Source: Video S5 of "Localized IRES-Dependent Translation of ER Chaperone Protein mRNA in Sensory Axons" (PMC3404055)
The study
The authors culture dissociated dorsal root ganglion (DRG) sensory neurons from adult rats, transfect them with two-reporter (bicistronic) constructs, and use fluorescence recovery after photobleaching (FRAP) to test how mRNAs carried into axons may be translated there.

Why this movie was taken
The neuron carries mCherry-myr, then the 5′UTR of grp78/BiP, then eGFP-myr, with the calreticulin 3′UTR for axonal targeting. Both reporters are myristoylated to limit diffusion. According to the caption this movie shows the eGFP channel; no inhibitor is mentioned (the companion movie adds anisomycin). It is a single live confocal panel. Intensity is shown as a colour spectrum, with white brightest. The white box marks the region exposed to full laser power for bleaching; the arrow marks the terminal axon where intensity was measured. There is one frame per minute, with a printed clock from 0 to 30 min: 2 min before bleaching and 28 min after. Scale bar 50 µm.

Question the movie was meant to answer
How does eGFP fluorescence in the distal axon behave over time before and after photobleaching, and where along the axon do any changes occur?

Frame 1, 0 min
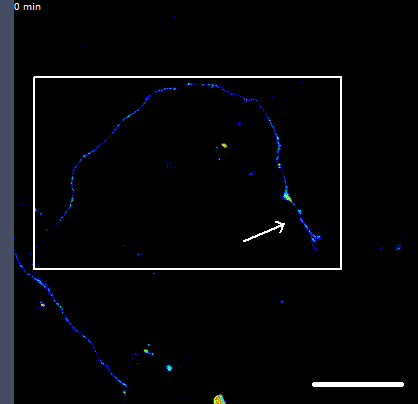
An adult sensory neuron has extended a thin axon that ends far from its cell body, which is out of view, so the terminal must be supplied either by transport from the soma or by proteins made on site. In other work, DRG axons carry ribosomes and localized mRNAs, and the calreticulin 3′UTR directs transcripts into them. Here one transcript encodes both reporters: mCherry-myr should be made by ordinary cap-dependent initiation, whereas eGFP-myr, as the second cistron, depends on whether the grp78/BiP 5′UTR can recruit ribosomes internally. Myristoylation tethers eGFP to membrane, slowing its spread from neighbouring axon. Bleaching destroys fluorescence but should spare the mRNA and translation machinery, so the test is whether new signal appears, and whether it arises distally or advances from the unbleached side.

At 0 min, before bleaching, the axon already holds eGFP along roughly 250 µm of its length within the bleach region. The signal is low and beaded along the shaft, and strongest in a swelling some 30 µm short of the branched tip, probably a varicosity rich in membrane or organelles. The first 15 µm or so inside the bleach edge is much fainter than the rest, so it will be a poor place to judge recovery. This standing pool shows that eGFP has accumulated here, but not where it was made. A stretch of axon outside the box also carries eGFP and can serve as an unbleached comparison, although its link to this axon is not visible.

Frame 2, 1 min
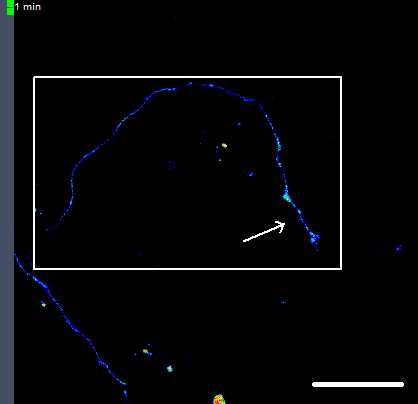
The axon holds its eGFP-myr pool essentially steady over this minute, still before bleaching. The same beaded shaft, distal swelling and branched tip carry signal at much the same level, and the axon outside the bleach region is equally unchanged. Membrane anchoring probably helps keep the pool in place, and any supply, whether local synthesis or transport, must be roughly balanced by loss or be too slow to register in one minute. A constant pool therefore cannot separate these sources.

The swelling looks slightly dimmer and individual beads differ, but with so few photons per spot this is within frame-to-frame flicker, so I would not read it as cargo leaving. The terminal's fine branches look slightly rearranged, possibly growth-cone motility, without net advance. This frame mainly sets the baseline: routine imaging at this interval causes no obvious fading, so a sharp drop after the laser exposure could be attributed to bleaching.

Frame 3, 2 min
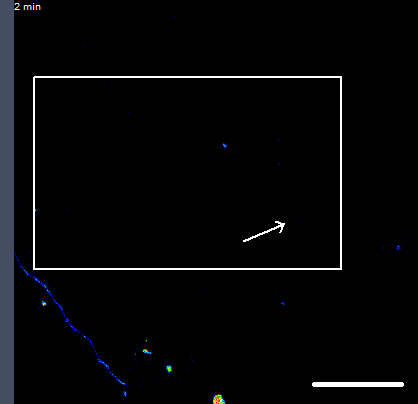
The axon has lost almost all its fluorescent eGFP-myr between these two frames, and this is photobleaching rather than protein turnover: shaft, swelling and branched tip go dark together within the exposed region, while axon outside it keeps its beaded signal at about four fifths of its earlier level. Only isolated specks remain along the former path, close to background; an off-axon particle in the box keeps some of its signal. The existing eGFP is probably still in the membrane but no longer fluorescent, while mRNA and ribosomes should be largely spared. Damage from the laser cannot be judged here, because this channel no longer shows the axon's shape.

This near-zero start makes later signal informative. Lateral diffusion of a membrane-anchored protein would probably cover only tens of micrometres in 28 min, so it should refill the axon nearest the unbleached side first and hardly reach a terminal some 240 µm away along the axon. Fast vesicle transport could cover that distance in minutes, however, so distal recovery alone would not prove local translation. No recovery is visible yet.

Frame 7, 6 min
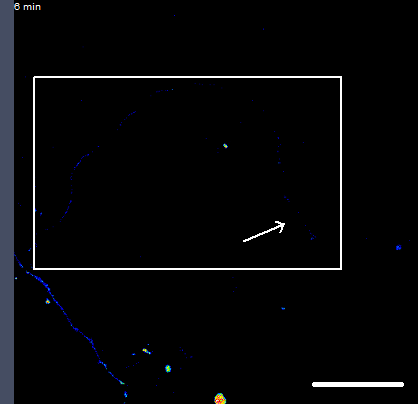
The axon is beginning to regain fluorescent eGFP-myr, and it does so most strongly in the limb nearer the unbleached side. Within a minute of the bleached frame, specks mark the lower proximal limb, and by 5–6 min that stretch is back to about a quarter of its earlier level. Recovery falls off with distance: roughly 17% farther up the limb, 8–9% toward the arch, and only 2–6% over the arch, the distal limb and the tip. These proximal stretches were about equally bright before bleaching, so the gradient is not a leftover of the old pattern. Membrane diffusion or delivery from unbleached axon would produce it. The few micrometres right at the bleach edge stay nearly dark, but they were already the faintest part of the axon and cannot test this.

The sparse specks at the swelling and tip are too far away for diffusion. Local translation would fit, but GFP maturation takes from a few minutes to tens of minutes (PMC5802385), so such early signal may come partly from immature eGFP that survived the laser or from reversible dark states, which in live nuclei recover within seconds (PMC4169462). An off-axon particle in the box shows such a component: it jumps to about half its former brightness by 4 min and then holds. The unbleached axon has meanwhile faded to about two thirds, so recovery is slightly understated. The returning outline shows that the axon has not grossly fragmented.

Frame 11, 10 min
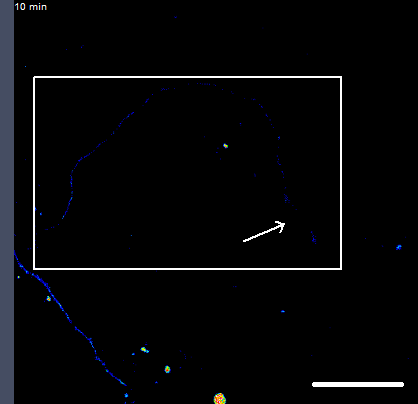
The axon keeps regaining fluorescent eGFP-myr along its bleached length, still mainly in the proximal limb, which now holds about a quarter to a third of its earlier signal, against about a tenth over the arch, the distal limb and the tip. The nearly continuous dotted line at 10 min overstates the gain, because the unbleached axon and off-axon particles also brighten in that one frame, probably through focus. From 7 to 9 min the rise is real but modest: segments in the proximal limb join up, and small clusters persist at the former swelling and the tip, with the short shaft between them only flickering near detection.

The proximal-to-distal gradient remains what diffusion or delivery from unbleached axon would give, so most of this early recovery need not be local synthesis. The distal signal is too remote for diffusion from that side and may be scattered synthesis, delivered vesicles, or eGFP maturing after the bleach. The off-axon particle stayed at about half its former level from 4 to 8 min while the axon's signal roughly doubled, so reversible dark-state recovery alone looks insufficient. No moving cargo is resolved at this interval.

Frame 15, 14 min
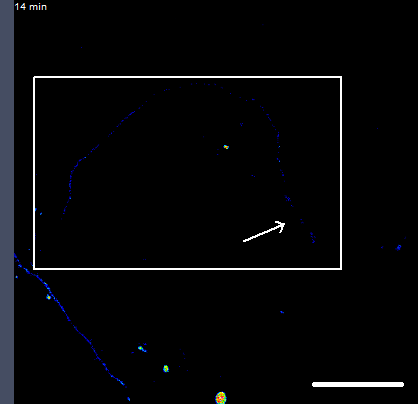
The axon goes on recovering eGFP-myr, but slowly. It is dimmer at 11 min than at 10 min only because the field-wide brightening of the 10 min frame has passed; from 11 to 14 min its total climbs again, from about 12% to nearly 15% of the level before bleaching. The proximal limb edges up to a little under a third, and the middle of the axon from about 8% to 11%. At the terminal, specks recur between the former swelling and the tip, briefly forming a dotted link at 13 min, but the tip itself fluctuates between about 10% and 15% with no clear gain.

Slow local synthesis with delayed eGFP maturation is compatible with this pace, and so is slow delivery from unbleached axon, which the better-filled proximal limb still suggests. A finite pool of surviving immature eGFP would also give a slowing curve. The bleach-edge stretch is back to almost nothing at 14 min, which mainly reflects how little signal it ever held. The unbleached axon stays near 60% of its first level, so its early fading has largely stopped, and nothing resolvable travels toward the tip.

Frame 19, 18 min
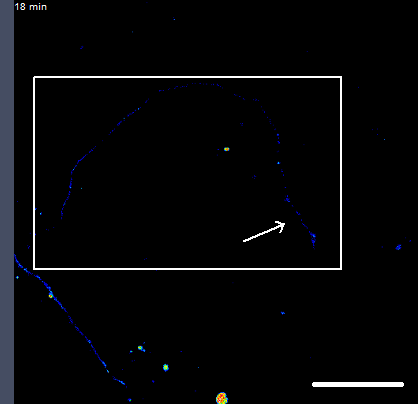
The axon's terminal is now gaining eGFP-myr much faster than the shaft. The tip, which held about a tenth of its earlier signal at 14 min, roughly doubles by 15 min and reaches about a third by 18 min, and the short shaft leading to it from the former swelling fills into a dotted line. The proximal limb creeps up to a similar third, while the middle of the axon stays near 15%. The terminal has therefore become a second site of recovery, cut off from the proximal one by a long stretch of poorly recovered axon, so diffusion along the membrane is unlikely to have fed it.

The off-axon particle rises only slightly and the unbleached axon is flat, so a focus change across the field is not the cause. The tip now outshines the former swelling, which was brightest before bleaching; simple dark-state recovery should restore the old pattern and would be over sooner. Local synthesis near the tip, with delayed eGFP maturation, is a good candidate. However, the sudden step at 15 min is sharper than slow maturation would predict, so captured vesicles, or growth-cone membrane spreading into the focal plane, may contribute. No cargo is resolved.

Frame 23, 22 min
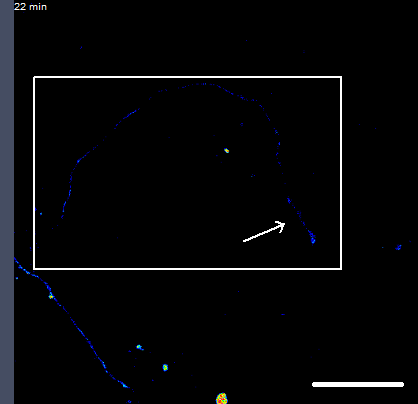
The axon keeps adding eGFP-myr at its terminal, which holds between two fifths and half of its earlier signal from 20 to 22 min. The tip cluster is present every minute and draws into a somewhat denser knot from 20 min, so it is a retained pool rather than flicker. Part of the peak at 21 min is a brief brightening that the unbleached axon shares, but the tip stays above its 18 min level at 22 min after that has eased. Drawing together of growth-cone membrane can brighten the knot, yet the area with detectable signal grows as well, which favours some added eGFP.

The distal half of the arch also fills in, from about an eighth to roughly a quarter of its earlier signal, so recovery now reaches the middle of the axon. The proximal limb has stopped rising clearly, at about a third to two fifths, as expected if diffusion from unbleached axon slows with distance. The faint dotted curve near the bleach edge at 21 min falls back at 22 min and says little, since it was dim before bleaching. The off-axon particle does not gain. Local synthesis with membrane retention fits the terminal well; unresolved vesicle delivery and capture cannot be excluded.

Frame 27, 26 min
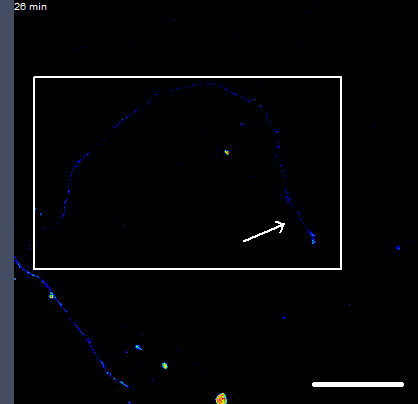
The axon holds its retained terminal pool of eGFP-myr at about half the level before bleaching and probably adds a little to it. The tip cluster is present every minute and carries brighter points at 25 and 26 min. The jump from 23 to 24 min is shared by the unbleached axon, but from 24 to 26 min that axon is steady or slightly dimmer while the tip does not fall. Brighter points within the knot could still be membrane drawing together rather than added protein. The former swelling fills out as a loose patch, to about a sixth of its earlier signal, and the short shaft between it and the tip is better filled than at 22 min.

The proximal limb fluctuates around two fifths without a lasting rise, and the middle of the axon holds near a fifth. The axon thus has two better-recovered ends with a poorer stretch between them: diffusion or delivery from unbleached axon can account for the proximal end, but not easily for the tip. The faint dotted curve at the bleach edge stands at about a third of its low starting level, so it does not really lag its neighbours. Local synthesis with membrane retention still fits the terminal best; without an inhibitor here, unresolved vesicle delivery remains open.

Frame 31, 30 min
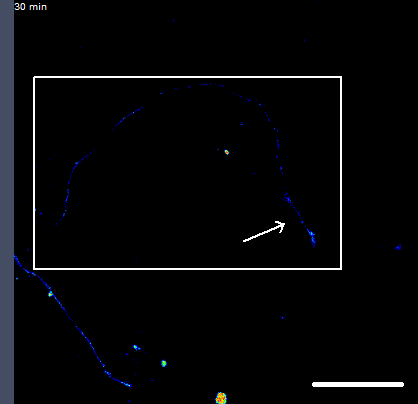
The axon ends the recording still holding its terminal pool of eGFP-myr, now at nearly three fifths of the level before bleaching. The tip cluster is present every minute, lengthens along the growth cone and joins a dotted shaft back to the former swelling, which has drawn into a small brighter patch by 29–30 min and regained about a fifth of its signal. The tip's gain in these minutes is small but continues its rise. The proximal limb stays at plateau with shifting gaps, and the unbleached axon and off-axon particle show no rise that would point to focus.

After 28 min, recovery of the whole bleached axon is partial, a little under a third of baseline without allowing for the fading of the unbleached axon. It is uneven: highest at the tip, nearly as high in the lower proximal limb, and lowest, near a fifth, in the long stretch between. The proximal part, graded from the unbleached side and levelling early, is what diffusion or delivery from there would give. The late, separate terminal gain is what local translation driven by the grp78/BiP 5′UTR would produce near the tip, but excluding vesicle delivery needs the anisomycin comparison.

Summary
A DRG axon can supply its far end by transport from the soma or by translating localized mRNA on site. Here, eGFP-myr should be made only if ribosomes start at the grp78/BiP 5′UTR, and its membrane anchor should keep new protein near its source. The axon held a steady pool at 0–1 min, strongest in a swelling short of the tip. Bleaching removed nearly all of this signal by 2 min, while unbleached axon kept about four fifths, fading to about three fifths over the next minutes. Recovery then had two parts. The limb nearer the unbleached side recovered first, graded with distance (about a quarter of baseline at its lower end by 5–6 min, a few per cent beyond the arch), and levelled off from about 18–20 min. The terminal stayed near a tenth until 14 min, stepped up at 15 min, and rose to nearly three fifths by 30 min. The long stretch between them reached only about a fifth. Diffusion or delivery from unbleached axon can explain the proximal part; local synthesis with membrane retention fits the terminal part best, although the earliest signal may include dark-state recovery or maturation of existing eGFP.

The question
Largely answered for where and when: fluorescence is stable at 0–1 min, almost absent at 2 min, and returns to a little under a third of baseline overall by 30 min, early and graded in the proximal limb, late and strongest at the terminal (compare 6, 14, 22 and 30 min). The poorly recovered stretch between the two ends makes membrane diffusion an unlikely source for the tip. The faint bleach-edge stretch cannot decide this, because it was already the dimmest part before bleaching. The 10 min frame is brighter across the whole field and should not be read as a burst. The mechanism is not established by this movie alone. In the companion neuron given anisomycin, the growth-cone region stays dark and the terminal including its swelling regains about a tenth, against about a third here; in an anisomycin neuron with another IRES (EMCV), axon near the bleach edge recovers but the measured terminal does not. Both support synthesis-dependent terminal recovery, with some synthesis-independent refilling near the edge, but each is one example. Minute-interval frames could miss fast vesicles, and internal initiation cannot be shown from eGFP alone.

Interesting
1. The old swelling dominated before bleaching, but the tip dominates afterward (nearly three fifths recovered against about a fifth). New protein may be made or captured preferentially at the tip, while the swelling accumulates slowly. The step at 15 min hints at a discrete delivery or a growth-cone shape change. Confidence is moderate, since the tip also compacted. Test: photoconvertible reporter, a membrane dye for normalization, and single-mRNA imaging.

2. A short stretch of the proximal limb, about 80–90 µm along the bleached axon, recovers to about a third while its flanks reach only a tenth to a fifth. It interrupts an otherwise falling gradient, so it could be a translation site, a place where delivered membrane is retained, or simply better in focus. Confidence is low. Test: repeat bleaching of the same axon, then map ribosomes, mRNA and nascent peptides.

3. The terminal changes from branched to a compact, elongated shape without clear advance, and the proximal limb shifts sideways by 2–3 µm. The axon probably remains motile, but laser stress could contribute; stress might even favour grp78/BiP translation. Confidence is moderate for the shape change and low for the cause. Test: mock bleaching, lower laser doses, and calcium and ER-stress reporters.

